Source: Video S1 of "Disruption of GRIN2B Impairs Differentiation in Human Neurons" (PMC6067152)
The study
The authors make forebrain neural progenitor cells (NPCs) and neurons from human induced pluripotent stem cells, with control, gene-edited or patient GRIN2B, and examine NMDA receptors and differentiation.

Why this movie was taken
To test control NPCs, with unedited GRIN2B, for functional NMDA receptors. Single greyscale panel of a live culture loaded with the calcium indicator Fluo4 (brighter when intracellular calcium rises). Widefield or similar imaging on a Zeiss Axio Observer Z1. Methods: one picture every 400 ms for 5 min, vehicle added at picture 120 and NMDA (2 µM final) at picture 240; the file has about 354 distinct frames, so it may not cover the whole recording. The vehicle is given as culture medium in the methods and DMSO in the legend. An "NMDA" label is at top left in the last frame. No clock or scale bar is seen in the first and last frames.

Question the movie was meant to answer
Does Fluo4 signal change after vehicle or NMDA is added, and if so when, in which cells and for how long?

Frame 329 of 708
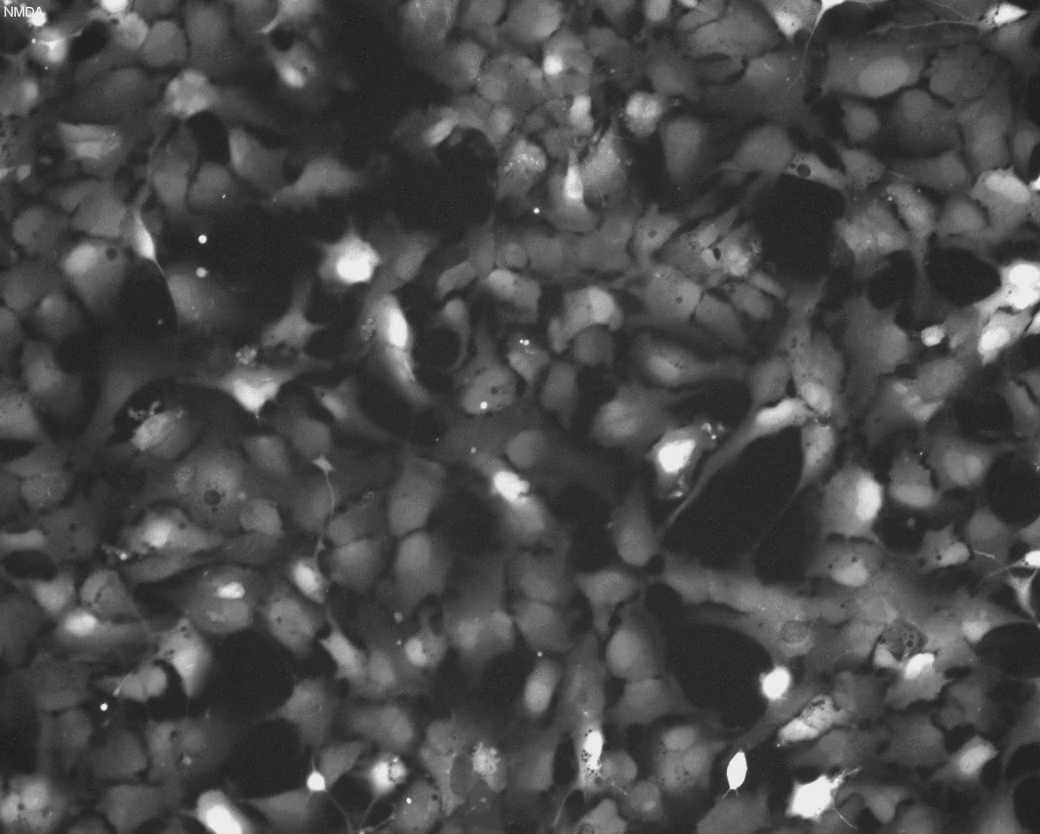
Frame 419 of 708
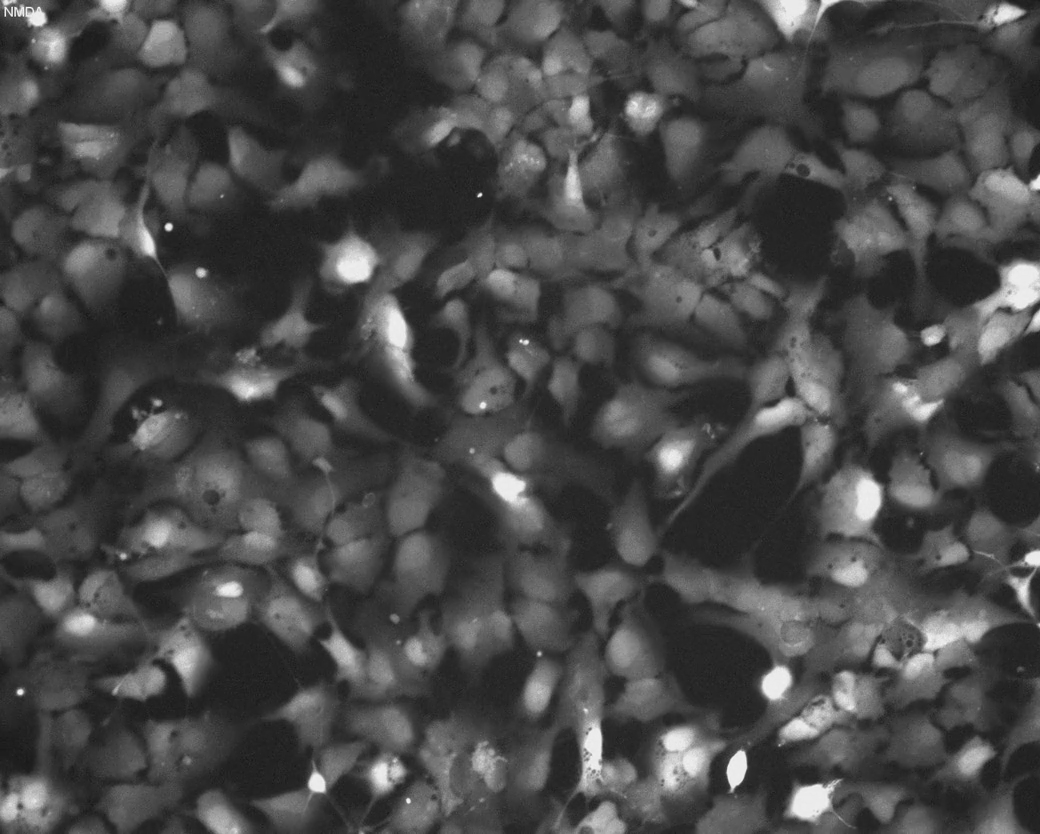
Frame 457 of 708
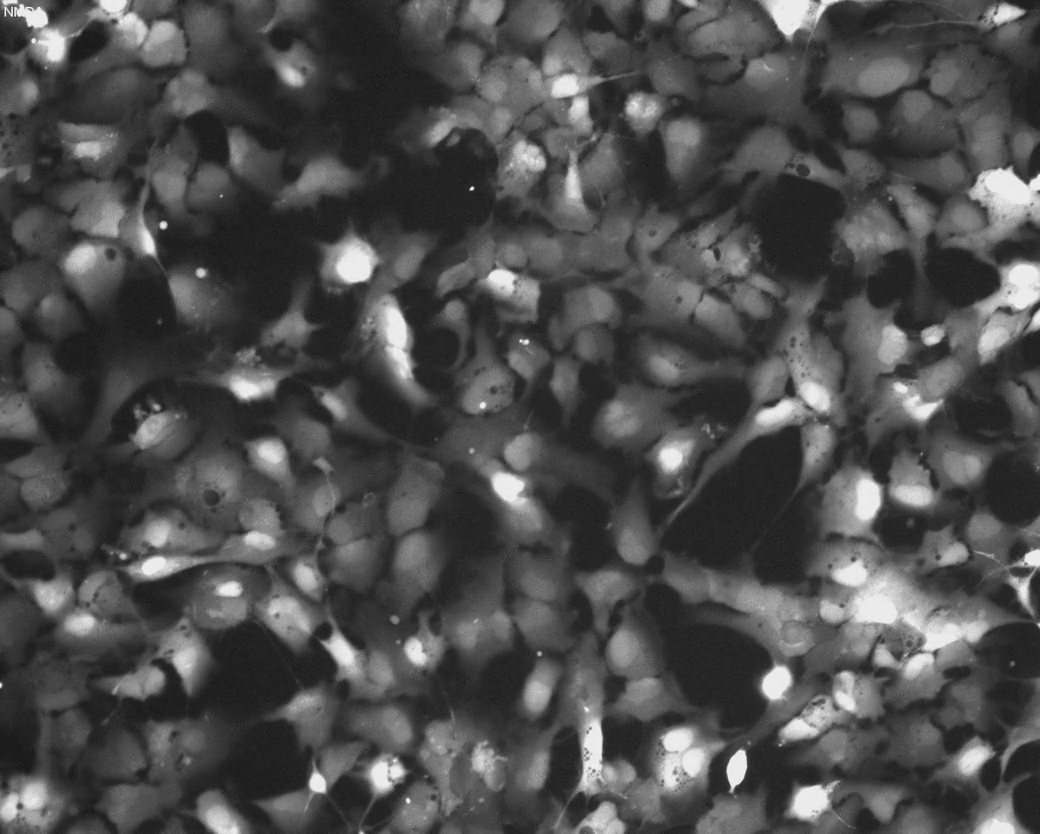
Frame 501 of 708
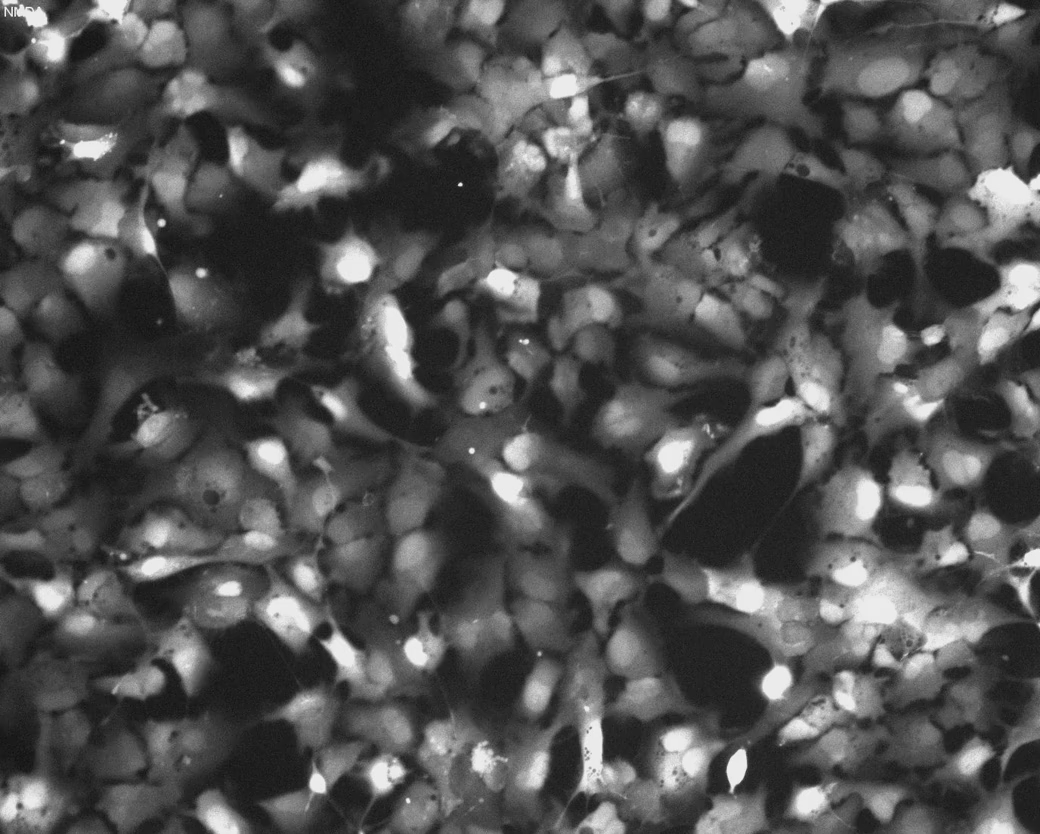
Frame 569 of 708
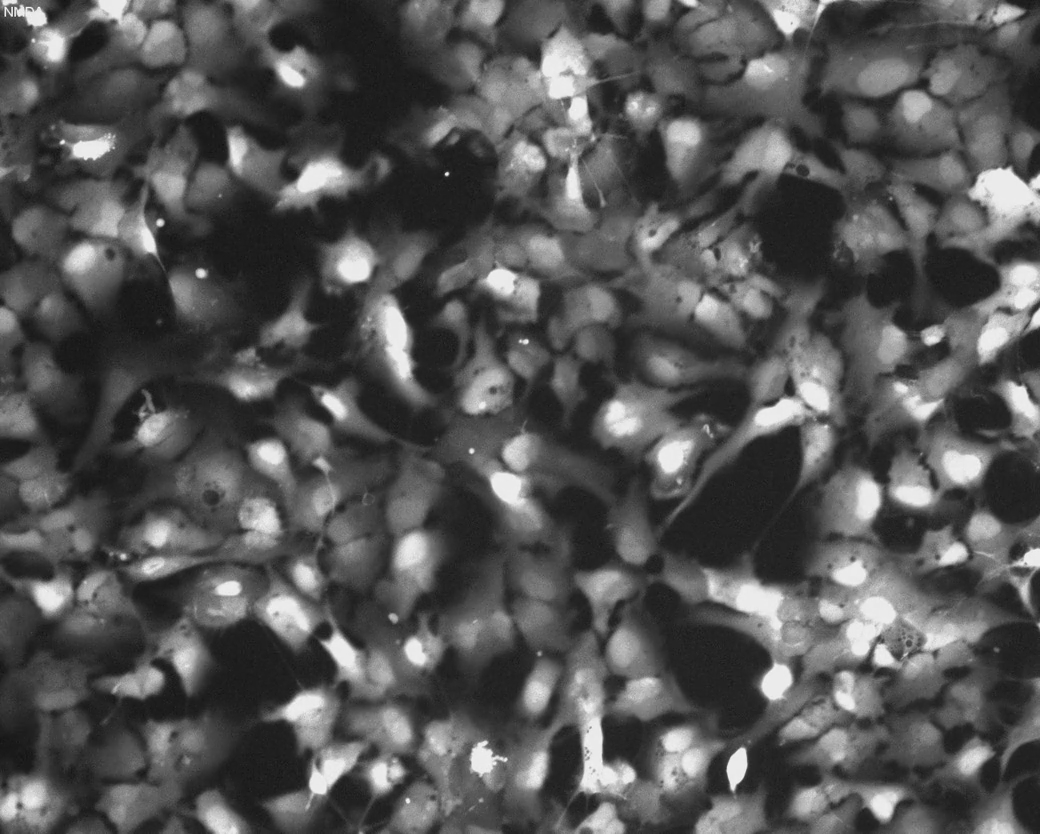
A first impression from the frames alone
Main rise is delayed by more than a minute after a sparse prompt response and a lull. NMDA at 240 is followed by a scattered minority of rises and a quieter period around 343-384. Many cells then climb between about 404 and 565, often to saturation and for longer than the first responses. Direct NMDA receptor opening is known to take milliseconds, so the main response needs another step. Options are slow depolarization relieving magnesium block, accumulating glutamate or ATP, store release with store-operated entry, or phototoxic stress unrelated to NMDA. The largest effect in the movie is therefore the one least directly explained by the receptor being tested.

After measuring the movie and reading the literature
Main calcium rise comes late, already plotted
In one dish of human neural progenitor cells, about one cell in seven brightened soon after NMDA was added and about half brightened strongly more than a minute later; the paper's own graph shows this delay, and no test shows that NMDA caused it.

No file here can show that NMDA causes the late calcium rise. That needs a full-length vehicle-only culture, or a receptor blocker, and none of the six movies has either. What can be judged is whether the late rise is there, and it is.

Human neural progenitor cells were loaded with a calcium dye and given vehicle, then NMDA. Of 264 segmented regions, 4 passed a 50% increase during the vehicle period, 37 in the first 40 seconds or so after NMDA, 15 in the lull and 131 afterwards. The late rise reached half height at a median of 93 seconds, taking each frame as 0.4 seconds. A second segmentation agreed. Gaps darkened while cells brightened, and sharpness stayed level, so focus or lamp changes do not explain it. Few cells saturate, and 100 of 264 regions were not clearly raised at 531-581.

All five other movies were opened. Three day 21 cultures rose within seconds without a late phase. One, listed as loss-of-function, was slow, and day 5 cells showed a prompt step followed by a second maximum. There is only one progenitor movie, so the finding cannot be repeated in progenitors.

Early responders were more likely to rise late (31 of 37 against 106 of 227) and did so sooner. I first took this as slight support for a build-up started by NMDA. A further check weakened it: regions active before any liquid was added showed the same tendency (11 of 12 against 126 of 252), and the difference vanished in the brightest third. It may simply mark excitable cells.

A slow response to NMDA through later steps remains my leading view at 40%. A delayed reaction to added liquid or light is close behind: vehicle was followed for only 48 seconds, shorter than the latency, and signal was creeping upward before any addition. Slow mixing is a rival the first reader missed. The reader's logic, that fast channel opening alone does not set such a delay, holds if NMDA arrived promptly. The named mechanisms are untested.

The paper already plots the delay: Figure 2G, Day 0 shows the bump, dip, flat stretch and late rise. The text does not comment on it, and the axis appears to give picture numbers as seconds. In rat neurons, low-dose NMDA responses that also need L-type channels are known; delayed calcium failure after toxic glutamate is known but slower. What remains new is only per-region counts. The finding is real, in the source paper, and unexplained.

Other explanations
1. Delayed response to liquid addition (vehicle or NMDA bolus) or to accumulated light and handling, not to NMDA (about 35%). For: vehicle was followed for only 120 frames (48 s), shorter than the 68-121 s latency, so a late vehicle effect could not be seen; signal already creeps up before any addition, about a third as fast as the late rise, and cells active before any addition join the late rise. Against: mmc4-6 decline late with no separate late rise under the same stated protocol, though they are older cells.
2. Slow mixing of NMDA in this dish (about 15%). For: no flow system is described; mmc7 is also slow. Against: addition disturbs the field within one decoded frame; three dishes respond in seconds; no strong gradient (rho with x -0.24, with y 0.06), though a dose rising evenly over the field is not excluded.
3. Excitotoxic delayed calcium deregulation (about 7%). For: small early then sustained rise with variable timing. Against: published case uses 100 uM glutamate on mature neurons over tens of minutes; here the signal is already falling.
4. Focus, exposure or dye artefact (about 3%). Against: a check, and 12 of 264 regions fall while 164 rise.

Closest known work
PMC6067152 (opened): the nearest; same recording, delayed mean rise plotted in Figure 2G. Left over: only the per-region counts (37 of 264 early, 131 of 264 late) and the non-specific early-late link.
PMC4598481 (opened, passages): rat hippocampal neurons, Fluo-4, 5 uM NMDA response blocked by APV and MK-801 and also reduced by nimodipine; same idea of an indirect route at low dose, but followed for 45 s after agonist in the passages read, with no minute-long lull seen.
PMC9313431 (opened, passages): delayed calcium deregulation, variable per cell; toxic glutamate dose, mature neurons, tens of minutes.
PMC8661903 (opened, passages): mature human iPSC-derived neurons, Fluo-4, NMDA with glycine, images 1-3 min apart; too slow to resolve a lull.
PMC7894481 (not opened; opening of abstract only): connexin-43/purinergic calcium in tanycytes, a possible amplifying route.

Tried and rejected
Focus or exposure change: rejected. A front crossing the field: not supported. Cell-to-cell spread: the neighbour correlation (0.39 vs null 95% 0.17) is strongest under 30 px, probably split cells, and then weak: 34.6 frames apart at 30-50 px, 47 beyond 120 px, so not used. Early-late link as evidence for NMDA dependence: withdrawn, because pre-addition activity predicts the late rise too and the link fails in the brightest third. First attempt at these checks stopped with a code error after two results. The saturation spike at 441 is a bright line.

